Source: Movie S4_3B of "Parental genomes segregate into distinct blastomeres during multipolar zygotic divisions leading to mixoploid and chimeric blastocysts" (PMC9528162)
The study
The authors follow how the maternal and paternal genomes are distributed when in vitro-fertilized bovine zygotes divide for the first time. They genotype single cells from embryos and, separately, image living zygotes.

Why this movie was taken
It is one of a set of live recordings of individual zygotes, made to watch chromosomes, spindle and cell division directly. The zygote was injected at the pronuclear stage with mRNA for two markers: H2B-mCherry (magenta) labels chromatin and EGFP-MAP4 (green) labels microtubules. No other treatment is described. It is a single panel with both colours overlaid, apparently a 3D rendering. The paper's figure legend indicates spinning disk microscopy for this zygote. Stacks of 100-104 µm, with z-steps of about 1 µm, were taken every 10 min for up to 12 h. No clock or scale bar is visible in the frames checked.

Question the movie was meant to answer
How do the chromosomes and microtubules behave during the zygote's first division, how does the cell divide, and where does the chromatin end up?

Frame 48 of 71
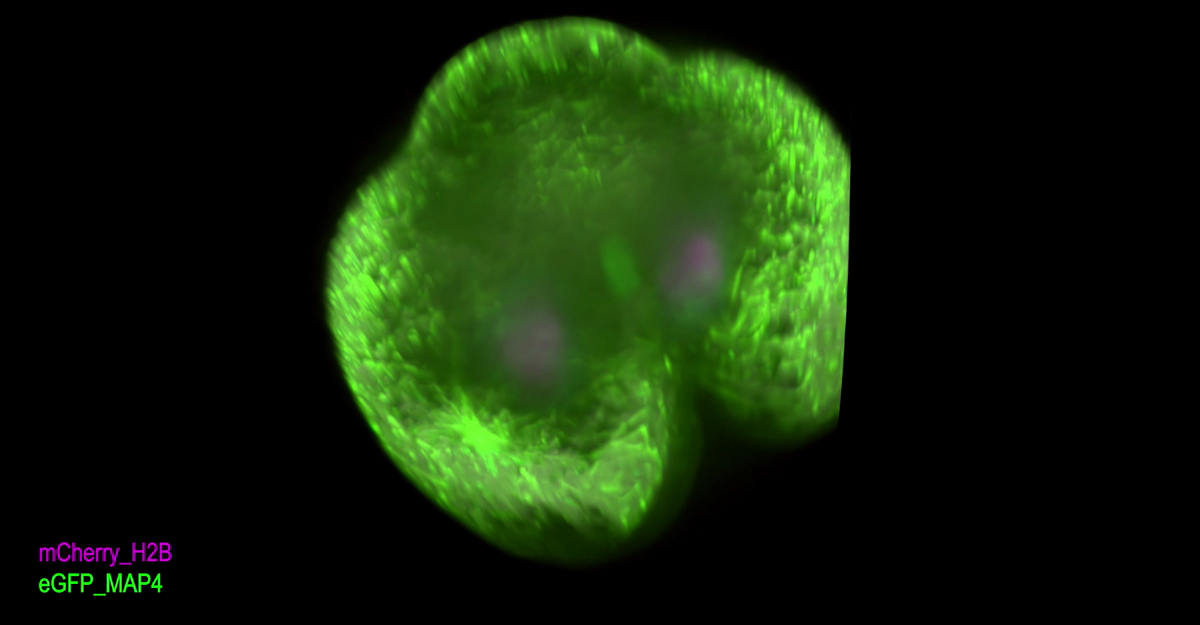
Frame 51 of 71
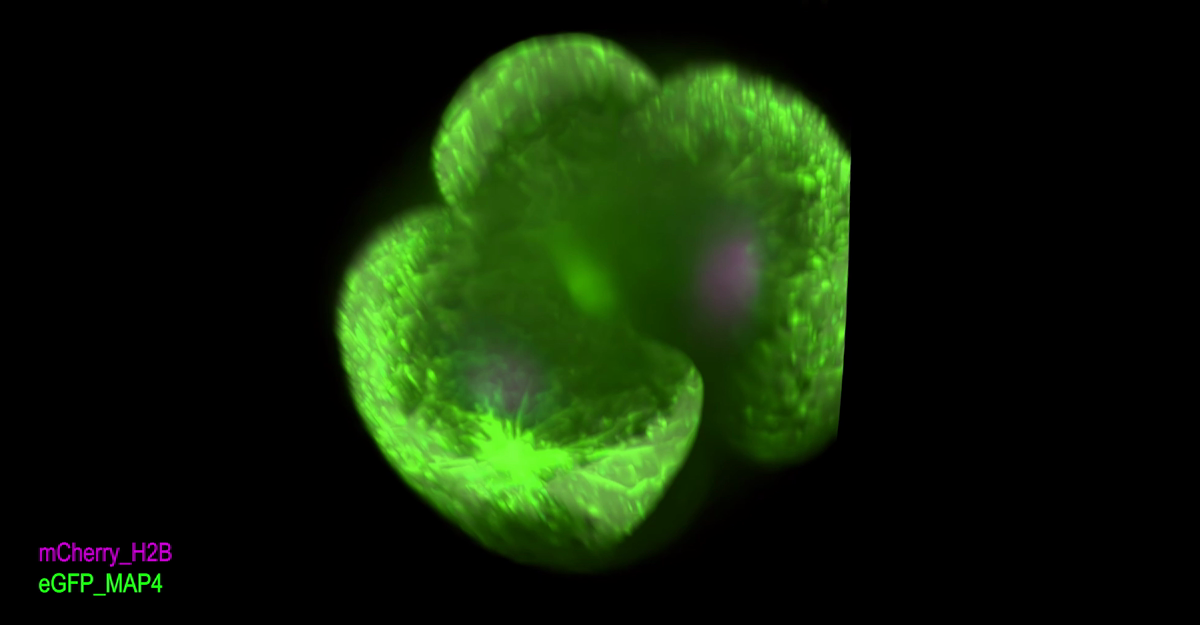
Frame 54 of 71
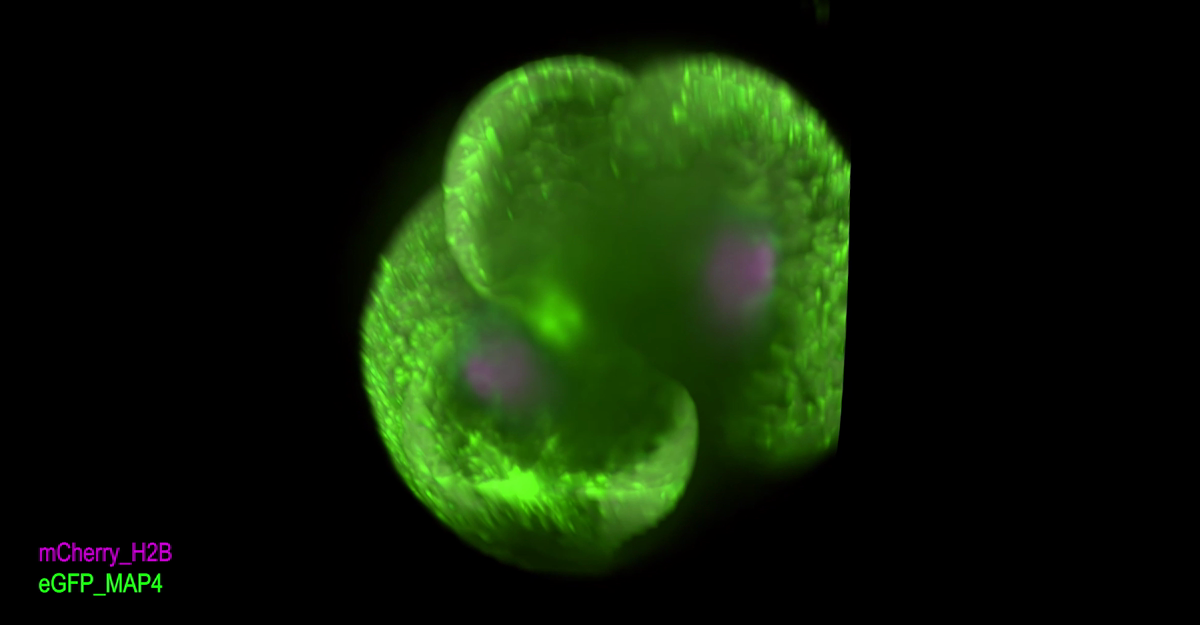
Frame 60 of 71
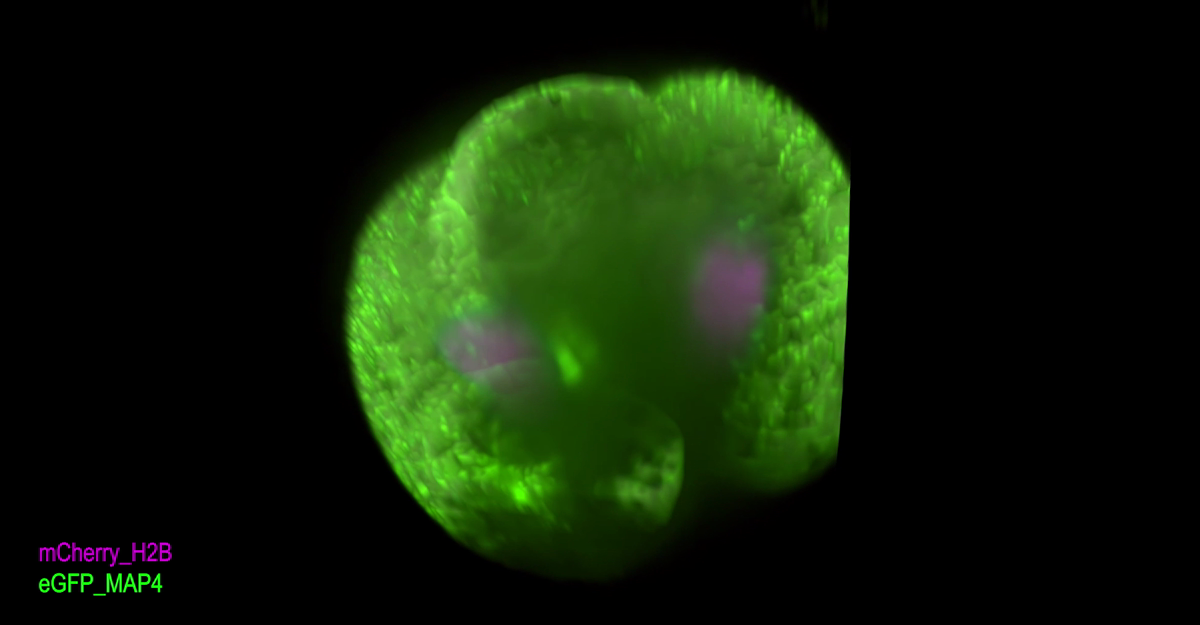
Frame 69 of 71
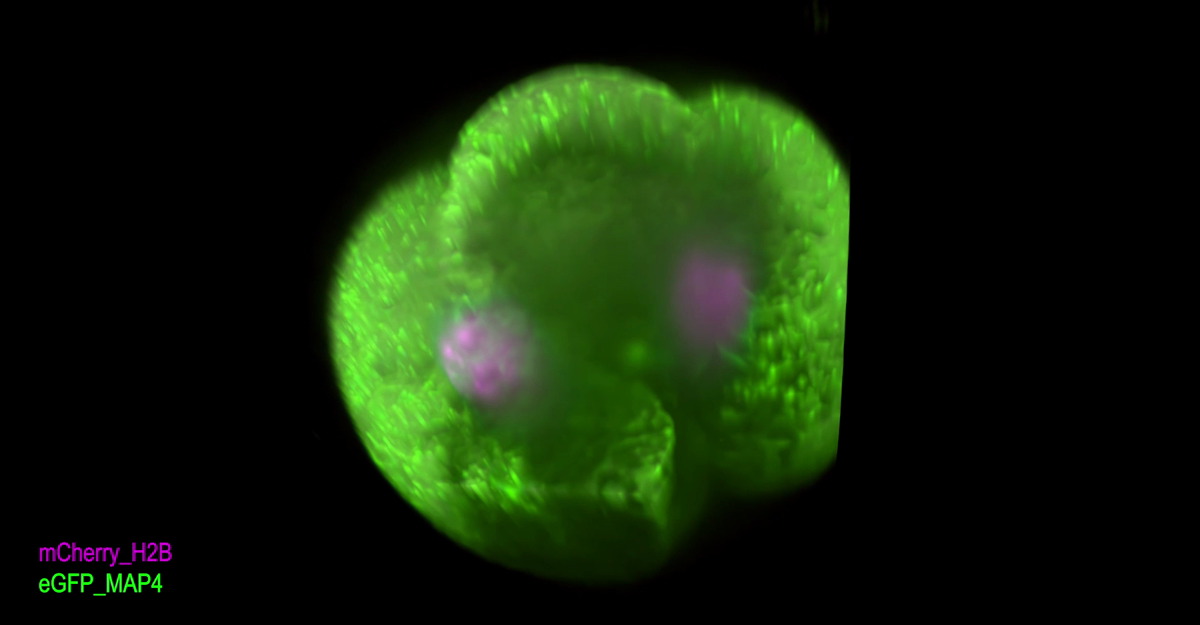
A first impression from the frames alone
Three-lobed cleavage around one bipolar chromosome division, leaving a lobe with no visible chromatin. Seen: one metaphase plate (27-29) splits into two parallel sets with one midzone between them. The cortex then indents at three places (46-48), and three lobes persist to the end. H2B shows only two nuclei, with none in the third lobe. Established: multipolar spindles are the usual explanation for direct cleavage into three cells. Inference: here the number of furrows is uncoupled from the number of chromosome sets, so a zygote could make an anucleate blastomere without chromosome missegregation. Alternatives are a lobe still joined to its neighbour, a second minor spindle axis along the view direction, or weak chromatin hidden at depth.

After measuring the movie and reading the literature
Cow egg splits in three, one part nucleus-free
In this one recording, a fertilized cow egg separated its chromosomes into two sets but cut its cell body into three lobes, one with no visible nucleus; the source paper itself reports this, for this same movie.

What could not be tested comes first: the render cannot prove that the third lobe was fully cut off, and this embryo was not karyotyped, so 'without chromosome missegregation' is unsupported.

A cell normally makes one cut for two chromosome sets. In this one bovine zygote there are two sets and three lobes. Chromatin forms one plate, splits into two parallel sets and leaves a single midzone. A deep furrow enters from the lower right at frame 46, and two shallower notches open on the upper side at frame 48, outlining a third lobe. All three remain at the last frame, but the upper notches have lost more than half of their greatest depth, which leaves some room for a lobe still joined to its neighbour.

Only two H2B masses are found. The third lobe's interior stays at a median of 9-20 grey levels in blue, while the nuclei reach 71-227. Adding an artificial nucleus shows the limit: a full one would be obvious, one at a fifth to a third of that contrast might be missed, and a nucleus in the control movie does fade that much with depth.

Of four other movies, one (3C) also ends with an empty-looking lobe, from two private spindles. The bipolar control 3A has two lobes and two nuclei, 3D three nuclei and 3E four. One spindle with three lobes is therefore seen once.

The source paper reports it. Its legend for this movie names one anuclear and two biparental mononucleated blastomeres, Fig. 3B draws the empty cell, and the abstract says cytokinesis can be uncoupled from karyokinesis. Sequencing and DNA staining of other embryos support anuclear cells. Nothing is left as new in the observation or its reading.

I looked for a cause. Punctate MAP4 texture appears in the future third lobe before the upper notches, which would fit the authors' stray-centrosome suggestion. The control went against it: the bipolar zygote shows as much texture far from chromatin, and another region of this same cell brightened too. The cause stays unknown. The finding is real, but it is the paper's own result, so interest is low.

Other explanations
1. Third lobe still joined to a neighbour, or a fold. For: upper-right notch 28 to 12 px, upper-left 34 to 11 px. Against: the lobe keeps its outline to frame 71; paper draws three closed cells. About 10%.
2. Hidden or faint chromatin. For: depth fading in 3A; limit 20-30%. Against: sister nuclei bright, no third chromosome group at any stage. About 5% for a nucleus; a fragment is less excluded (three of 12 sequenced anuclear blastomeres had fragments).
3. Second minor spindle along the view axis. For: the render hides depth. Against: one plate and one midzone in all frames viewed. About 3%.
4. Cause, not alternative: a chromosome-free aster in the third lobe. For: MAP4 texture before the upper notches. Against: control 3A and another region of this cell have as much; no centrosome marker. About 15%.
5. Splice or display artefact: change between frames is continuous. Under 1%.

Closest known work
PMC9528162 (opened): the source and nearest; same movie, same observation, same inference. Nothing in the finding is left as new.
PMC8563290 (opened, passages): bovine zygotes with the same markers; distant dual spindles gave multiple furrows and failed cytokinesis. Differs: two spindles, no anuclear blastomere in the passages read.
PMC5575028 (opened, passages): human tripolar mitosis; chromosomes partitioned three ways, unlike here.
PMC11199590 (opened, passages): human first mitosis; five embryos with multipolar segregation, one with direct cleavage.
PMC10036495 (not opened): bovine time-lapse and nuclear abnormalities; abstract only.

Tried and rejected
Red channel for H2B: MAP4 green is drawn with red in it; blue used. Automatic blob counting: cortical patches also counted, so only the two tracked masses were used. Lobe-wide difference-of-Gaussians maximum (17-20): box comes near bright cortex and the left nucleus, not used as evidence. Fourth lobe at the bottom: not established. Splice check: nothing found. MAP4 patch as a specific third aster: failed against 3A. My first report gave its distance from chromatin as 100-150 px; centre to centre it is about 160-175.

